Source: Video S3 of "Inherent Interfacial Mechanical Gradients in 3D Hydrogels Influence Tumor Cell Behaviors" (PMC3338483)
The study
The authors embed OSU-2 cells, glioblastoma multiforme cells isolated from a patient, in soft Matrigel gels supported on rigid glass. They examine cell shape, actin organization and migration at different heights in the gel, and at several Matrigel concentrations.

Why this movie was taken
It is one of a set of time-lapse movies, a lower-plane and a higher-plane one for each Matrigel concentration. This one is the lower observation plane (less than about 50 µm) in 55% v/v Matrigel. Height zero is the first plane in which cells were seen, not necessarily the glass. Cells were pre-labeled with Cell Tracker Green CMFDA (green, a dye marking the cells); the grey background appears to be a transmitted-light image. Single panel, confocal microscope, 37°C and 5% CO2. Imaging began about 16 h after embedding, one image every 20 min for 12 h (36 frames). Gel movement was corrected by image alignment, according to the methods. No clock or scale bar is visible in the frames supplied.

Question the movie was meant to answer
What shape do the cells have at this plane, and how, if at all, do they move over time?

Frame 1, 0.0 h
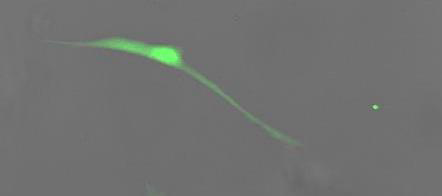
A patient-derived glioblastoma cell is stretched out in Matrigel, a soft basement-membrane gel rich in laminin and collagen IV, over rigid glass. In other work, such cells grip these ligands through integrins, extend processes by actin and microtubule assembly, and use myosin II to pull the body forward and release the rear. How far a process holds tension depends on how stiffly the matrix resists, so cells near the glass may feel more resistance than cells higher up. The movie asks what shape this near-bottom cell takes, and whether and how it moves.

About 16 h after embedding, the cell is already a strongly elongated, bipolar spindle, so it has had time to adhere and polarize its cytoskeleton along one axis. CellTracker fills the cytoplasm, so its intensity mostly follows cell thickness: the swollen body, which probably holds the nucleus, is brightest. From it, one side continues as a broad, tapering extension ending in a fine thread, and the other as a long, slender process that widens slightly toward its tip. That widening could be an adhesive or exploratory ending, but one frame cannot show which end leads. No neighbour touches the cell in this plane, and only the faint tip of another labelled cell shows at the margin, so present contact does not explain the shape; earlier contact cannot be excluded.

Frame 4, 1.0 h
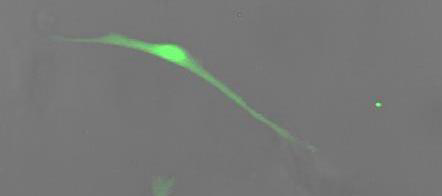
The cell is shifting cytoplasm toward its long, slender process, the first hint that this end may lead. Over the hour the steep shoulder where the body met this process becomes a smooth taper, mostly after the first 20 minutes. The near part of the process thickens and carries more CellTracker, while the broad extension on the other side thins and dims. Probably myosin II contracts behind the nucleus and pushes cytoplasm into a process already anchored in the gel, though a small tilt or focus change could mimic part of this.

The body itself has barely travelled: roughly half of its small displacement is drift shared with the bright particle, and what remains, toward the process, is well under a quarter of the body's width. A faint fleck appears beyond the leading process only at 1.0 h, possibly a new exploratory tip. The opposite thread fluctuates without clear retraction, so the rear is probably still attached.

A second cell extends a broadening, forked end into view, still well short of contact.

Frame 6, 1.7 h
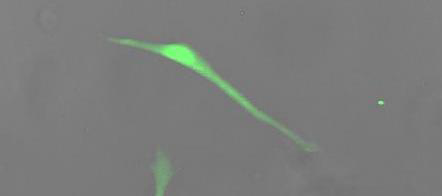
The cell now appears to be letting go at its rear, which supports the long process as the leading end. The broad trailing extension drained first, narrowing by 1.3 h while its thread kept its full reach; the thread then lost most of its length within one 20-minute interval. This abrupt shortening suggests stored tension released once adhesions failed, probably under myosin II pull, although a thread too thin or out of plane to detect could look similar.

At the front, cytoplasm keeps filling the process, and the earlier fleck is now joined to it by continuous CellTracker signal, so it was probably the true tip. That tip widens slightly but hardly advances, as expected of an anchored end. The body moves forward only modestly, though by at least twice the particle's drift, so it has started to travel while the rear shortens far faster.

The second cell advances steadily toward the first, its forked end becoming a pointed, swollen front on a narrower stalk.

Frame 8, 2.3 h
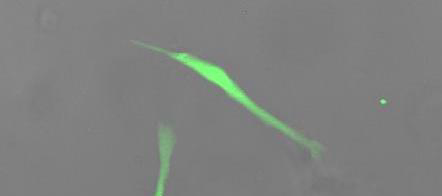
The cell has begun to move its body, sliding it along the leading process toward an end that stays nearly fixed. The bulge, which probably marks the nucleus, shifts forward far more than the particle's drift, and the movement is a surge: it goes almost three times as far in the second 20 minutes as in the first, covering more than its own width. The back of the cell body follows more slowly, so the body stretches into a longer taper. This suggests the nucleus and surrounding cytoplasm are being drawn forward, by actomyosin pulling from the front, pushing from behind, or both.

The rear retracts mostly in the first interval, then slows while a fine thread remains, so detachment is incomplete. At the front, the tip splays into a small fork with little net advance, probably probing for new adhesions while holding the cell's traction. With the rear closing in, the whole cell shortens.

The second cell keeps extending at a steady pace, its pointed front now blunt, and still makes no contact.

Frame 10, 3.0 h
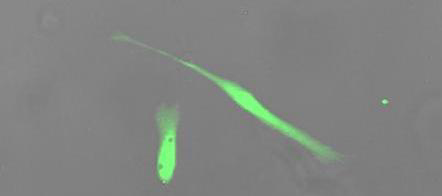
The first cell now migrates as a whole, in an uneven stride. Its body keeps sliding along the leading process, far beyond the particle's drift, but after continuing the surge for 20 minutes it covers only about half as much ground in the next 20. The front has resumed advancing, also mostly in the first 20 minutes, so body and front slow together. There the small fork becomes a broader, thicker end with a fine spike, probably renewed adhesion and actin assembly as cytoplasm arrives.

The rear thread, however, reaches farther back in each frame and ends in a small widening, so the cell lengthens again. This weakens my earlier reading of progressive rear release: either that end is regrowing, or a still-attached thread has come back into detectable view.

The second cell shows a different step. Its thick body enters and surges forward much faster than its fan-like front advances, shortening the stalk between them. By 3.0 h its rear is rounded with no visible tail, suggesting completed rear release offscreen and contraction toward an anchored front. The dark spots are probably dye-excluding vacuoles. The cells remain apart.

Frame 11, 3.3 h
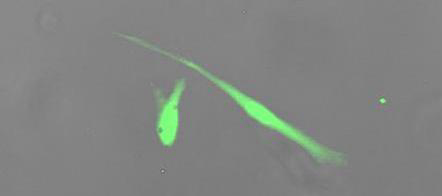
The second cell is now splitting its front and choosing between directions while its body keeps surging forward. The single broad fan has resolved into two arms: a thicker, CellTracker-rich one angled toward the first cell's trailing process and a much fainter one, thinner or out of plane. Probably the arms compete for adhesion and actin assembly, and the filled arm is winning. The two dark vacuoles travel with the body, keeping much the same spacing, so the cell is truly translocating. The rounded rear follows closely without a tail, as expected of contraction with little rear adhesion. A small unlabelled speck now lies behind it, perhaps shed material or debris it had dragged. A gap still separates the cells.

The first cell's body also slides forward, while its splayed front gains little. Its rear thread stops extending and loses its end widening, but stays in place, which favours a persistent attachment over sustained regrowth.

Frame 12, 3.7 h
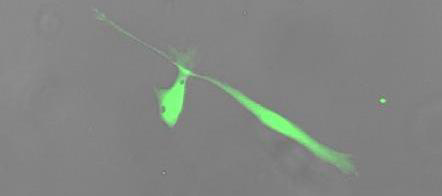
The second cell has apparently reached the first cell's trailing process and is pulling on it. Its CellTracker-rich arm now meets the process in a bright wedge spread along it, and the process, nearly straight before, bends toward the arm there. That bend suggests adhesion and actomyosin tension, since simple overlap at different heights would not explain it; local gel deformation could. A faint fan lies beyond the crossing, probably the arm's thin or out-of-plane leading edge passing the process. The competing arm has shrunk to a shoulder, supporting the filled arm as winner, while the body, vacuoles and tapered rear continue to advance.

The first cell is not halted: its body and front both move away from the contact. Its trailing process drains to a thin strand near the junction, as expected if stretched while cytoplasm moves forward. The far thread again reaches farther back and ends in a small fork, so my reading that it had stopped extending was premature; regrowth or a return into focus could explain this.

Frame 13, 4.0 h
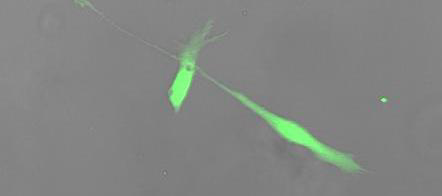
The second cell is now crossing the first cell's trailing process without stopping or turning back. Its faint fan lengthens into a broad, branched protrusion well beyond the crossing, advancing roughly twice as far as the body and tapered rear. Probably actin assembly drives the front while actomyosin draws the body after it; the shoulder left by the losing arm is absorbed as the body narrows, and the front vacuole reaches the crossing.

The bright wedge disappears and the first cell's process straightens, so the pull I inferred at 3.7 h was at most brief. Either adhesion released or tension straightened the strand; the cell probably slips over or under it.

The first cell's body keeps moving away, and its front sends out a fine spike. Its opposite thread thins as its forked end moves bodily outward to the edge of view. That favours active extension over a return into focus, so both ends may be pulling on the gel.

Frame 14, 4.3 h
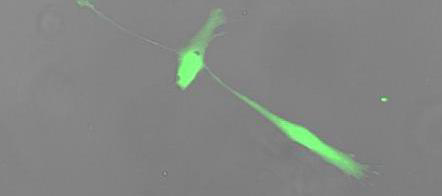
The second cell is hauling its body across the first cell's trailing process and deflecting it. The strand, nearly straight at 4.0 h, now bows in the second cell's direction of travel on both sides of the crossing, while the nearby particle barely moves. The body becomes angular where the strand meets it. This weakens my reading that the cell simply slips past: adhesion or physical snagging probably couples them, although gel moving with the cell could also carry the strand.

The second cell's rear advances farthest, the front vacuole less and the leading protrusion least, so the body becomes shorter and broader. That reverses the previous interval's front-led extension and suggests actomyosin contraction toward an anchored front. The protrusion consolidates into one main arm as its side branch shrinks.

The first cell keeps moving away, its trailing process thinning further. Its single front spike gives way to several fine ones, probably renewed probing, while its far forked end holds nearly still, consistent with anchorage.

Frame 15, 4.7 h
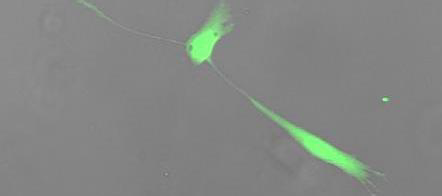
The second cell keeps hauling itself forward and drags the first cell's trailing process along, but the process is slipping toward the second cell's rear. Both crossing points shift in the direction of travel, though much less than the body. The strand now meets a drawn-out corner at the rear of the body, so adhesion or snagging probably resists there. On the far side the strand curves only near the body and stays in place farther away, which suggests the gel or local adhesions hold it and argues against wholesale gel movement.

The second cell's rear again travels farthest, consistent with continued actomyosin contraction. The body rounds up and the line between its two vacuoles swings, so its contents are probably rotating around the caught side. A side branch regrows as the main arm leaves view.

The first cell's body gains on its front, whose spikes lengthen, probably as bundled-actin probes. Its trailing strand keeps draining near the crossing, while the far end fills, so cytoplasm may also be gathering there.

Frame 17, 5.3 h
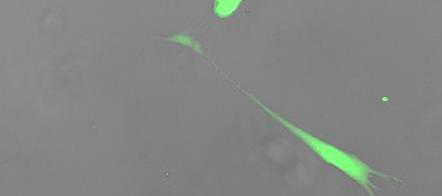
The first cell's far process has lost its anchorage and collapsed, just after the second cell broke free. By 5.0 h a gap separates the two cells, and the second cell's drawn-out rear corner is gone. Its rear jumps forward, then advances somewhat more slowly as the cell leaves view, as expected once adhesion or snagging gives way.

The strand survives the crossing but is left curved and sharply bent, probably slack. Its far end has begun to retreat, then recoils over most of its length by 5.3 h, packing its cytoplasm into a short, CellTracker-containing swelling with a fine point. The anchorage I inferred there was therefore temporary; the second cell's pull may have loosened it. Retraction stops near the old bend, suggesting a remaining attachment there, and the connecting thread straightens, consistent with renewed tension.

The first cell's body keeps advancing as its rear taper thins and its front spikes lengthen, but its pace is easing. The slowing is already present by 5.0 h, when the cells have just separated and before the far end has recoiled, so the collapse probably did not start it. Losing the opposing end does not make the cell lurch forward either, which argues that this end was not what held the body back.

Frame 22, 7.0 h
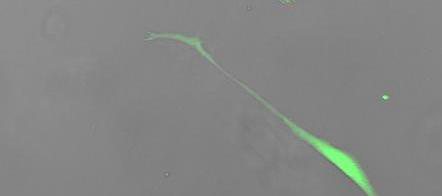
The first cell has stopped making headway and is rebuilding its opposite end, so it now resembles a two-ended cell in a tug-of-war. The slowing continues: its body only creeps forward until about 6.0 to 6.3 h, then slips slightly back, more than the particle drifts.

The collapsed far end repeatedly re-chooses direction near the old bend. By 5.7 h it has swapped its original point for an arm toward the second cell's exit path; that arm gives way to a brush of fine tips, then two branches. By 6.7 h only the branch heading away from the body remains, and by 7.0 h it has thickened and forked. Probably actin-driven probes form and fail until one adheres. The bend itself straightens while the brush is out at 6.0 h, then returns within about a body width of its old place, so a foothold there is plausible, though not a fixed point. The connecting thread stays straight, consistent with tension.

At the front, the spiked branch withdraws and disappears while its neighbour becomes a smooth, CellTracker-rich taper. The cell has probably committed to that branch, but its tip is out of view, so I cannot tell whether it is still advancing.

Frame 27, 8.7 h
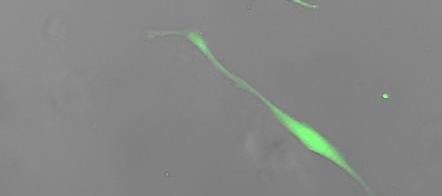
The first cell is reversing: its body now slides back toward the end it had been rebuilding. The thick body retreats in every interval, with its largest step between 8.0 and 8.3 h, while the particle hardly moves. The former leading taper drains to a faint strand as CellTracker signal fills the connecting process, so cytoplasm is shifting with the body. Probably actomyosin pull now favours the opposite end, although the former front stays extended to the edge of view and may still be attached. My reading that the cell had committed to that front now looks wrong, or was at most temporary.

The rebuilt end is not yet stable. The forked arm that seemed to have won is gone by 7.3 h; an arm reaching toward the second cell's exit path replaces it, lengthens by 7.7 h and is lost by 8.0 h. The swelling at its base stays near the old bend, supporting a foothold there, then edges outward as a new forked arm forms by 8.7 h in nearly the original direction.

A fine process from a labelled cell out of view lengthens into the field without contact. It could belong to a new cell or to the second cell, which left by the same margin.

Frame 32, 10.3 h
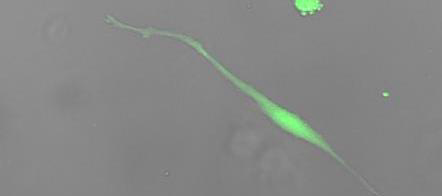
The first cell is now committed to its reversal, with the rebuilt end becoming the working front. That end falters once, losing its fork by 9.0 h, then elongates rapidly to a small fan by 9.7 h, pulls back slightly and holds as a fork. A small spiky node remains near where the 8.7 h fork ended, possibly a new adhesion site. The swelling at the old bend drains as the arm lengthens and the connecting process thickens, so its cytoplasm probably supplies both. The body slides toward this end, well beyond the particle's drift and mostly before 10.0 h, probably under actomyosin pull. The former front thins to a thread but still reaches the edge of view, so rear release is not complete.

The cell entering at the margin changes from a fine process to a spiky lobe, then within the last 20 minutes contracts to a bright, rounded edge fringed with small beads. These may be blebs or retraction remnants. Only this edge is in view, so I cannot tell whether the whole cell has rounded; if it has, cells leave retraction fibres behind both when they round for division and when they lose adhesion (HeLa cells, PMC10165398), so the fringe would not say which.

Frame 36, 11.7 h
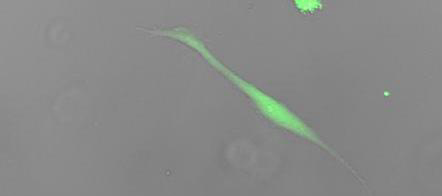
The first cell keeps moving its body in the reversed direction even as the new front loses its outermost reach. The body advances in small, fairly even steps until 11.3 h and then about twice as far in the last 20 minutes, while the particle stays nearly still. From 10.7 h the front arm shortens steadily to fine spikes. The swelling at the old bend refills with CellTracker, broadens and spreads outward. Traction therefore probably comes mainly from this foothold, not the distal tip. The thick part of the arm still ends near the former spiky node at 11.3 h but has drawn back past it by 11.7 h, so any adhesion there was temporary.

The former front comes briefly into view as a blunt end at 11.0 h, then thins to a faint thread still trailing far back. Its cytoplasm is being withdrawn, but release remains incomplete.

The neighbour's visible edge stays in place as its beads give way to short spikes, favouring retraction remnants over blebs; no division is visible, though most of that cell is out of view.

At this plane, the first cell thus remains a spindle that migrates along its processes and can reverse.

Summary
Glioblastoma cells in this gel move by holding a process out in the matrix and sliding the cell body along it, probably through integrin adhesion and actomyosin pull, neither of which is labelled. The first cell starts as a bipolar spindle. CellTracker-filled cytoplasm shifts into its long process by 1.0 h, and the body then surges between 2.0 and 2.7 h, by more than its own width every 20 minutes. It travels on more slowly until about 6 h, while the opposite process thins but persists. A second, more compact cell enters, chooses between two arms (3.3 h), meets that trailing process (3.7 h) and crosses it, bending and dragging it until the cells separate by 5.0 h. The process's far end then collapses to near the resulting bend by 5.3 h. From there the first cell grows and loses several arms; its body slips back from about 6.7 h and is clearly reversing by 7.3 h. By 11.7 h it has retraced a little under half of its path, about 5 of roughly 11 body widths, drawing its former front into a thin thread. Another labelled cell, new or possibly the second returning, shows a rounded, fringed edge at the margin by 10.3 h.

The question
At this plane the first cell is a thin spindle with long processes throughout (0.0, 3.0, 7.0 and 11.7 h). The second is shorter and thicker, with a fan-like or branched front and a rounded to tapered rear (3.0 and 4.0 h). Both migrate well beyond the particle's drift: the first along its own axis, unevenly and with a reversal (compare 4.0, 7.0 and 11.7 h); the second persistently until it leaves view. The cell at the margin shows only its edge, so its shape and travel cannot be judged. The movie answers clearly for the first cell but only partly for the population: few cells appear, some incompletely, and there is no scale bar, depth reading or actin label. It cannot show whether height or gel concentration causes this behaviour.

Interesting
First, the far process collapses just after the second cell drags it and breaks free, and reversal begins about an hour and a half later. Contact may have loosened an anchor and changed polarity. The coupling is fairly convincing, but causation rests on one event: the body was already slowing before the far end recoiled, and in the study's lower-plane 70% gel movie a trailing process recoils into a similar swelling without another cell body crossing it. Pulling or laser-cutting processes in isolated cells, with adhesion reporters and three-dimensional imaging, would test it.

Second, arms keep forming and failing from within about a body width of the old bend, and the reversed body moves toward it even as the distal arm shortens (11.7 h). The bend briefly straightens (6.0 h), so it is not a fixed point, but it may mark a renewable adhesion or a local matrix feature. I am moderately confident that it is a foothold, but not of what it is. Paxillin and laminin imaging with traction mapping could distinguish these.

Third, the second cell commits to the arm that is richer in CellTracker and loses the faint one (3.3 to 4.0 h). A spindle in the lower-plane 40% gel movie likewise keeps the thicker of two arms. Cytoplasmic filling may reinforce a winning arm or merely follow adhesion. I have low confidence in either, because the faint arm may lie out of plane. Volumetric imaging of many forks, with local Rac activation in one arm, would test the order.

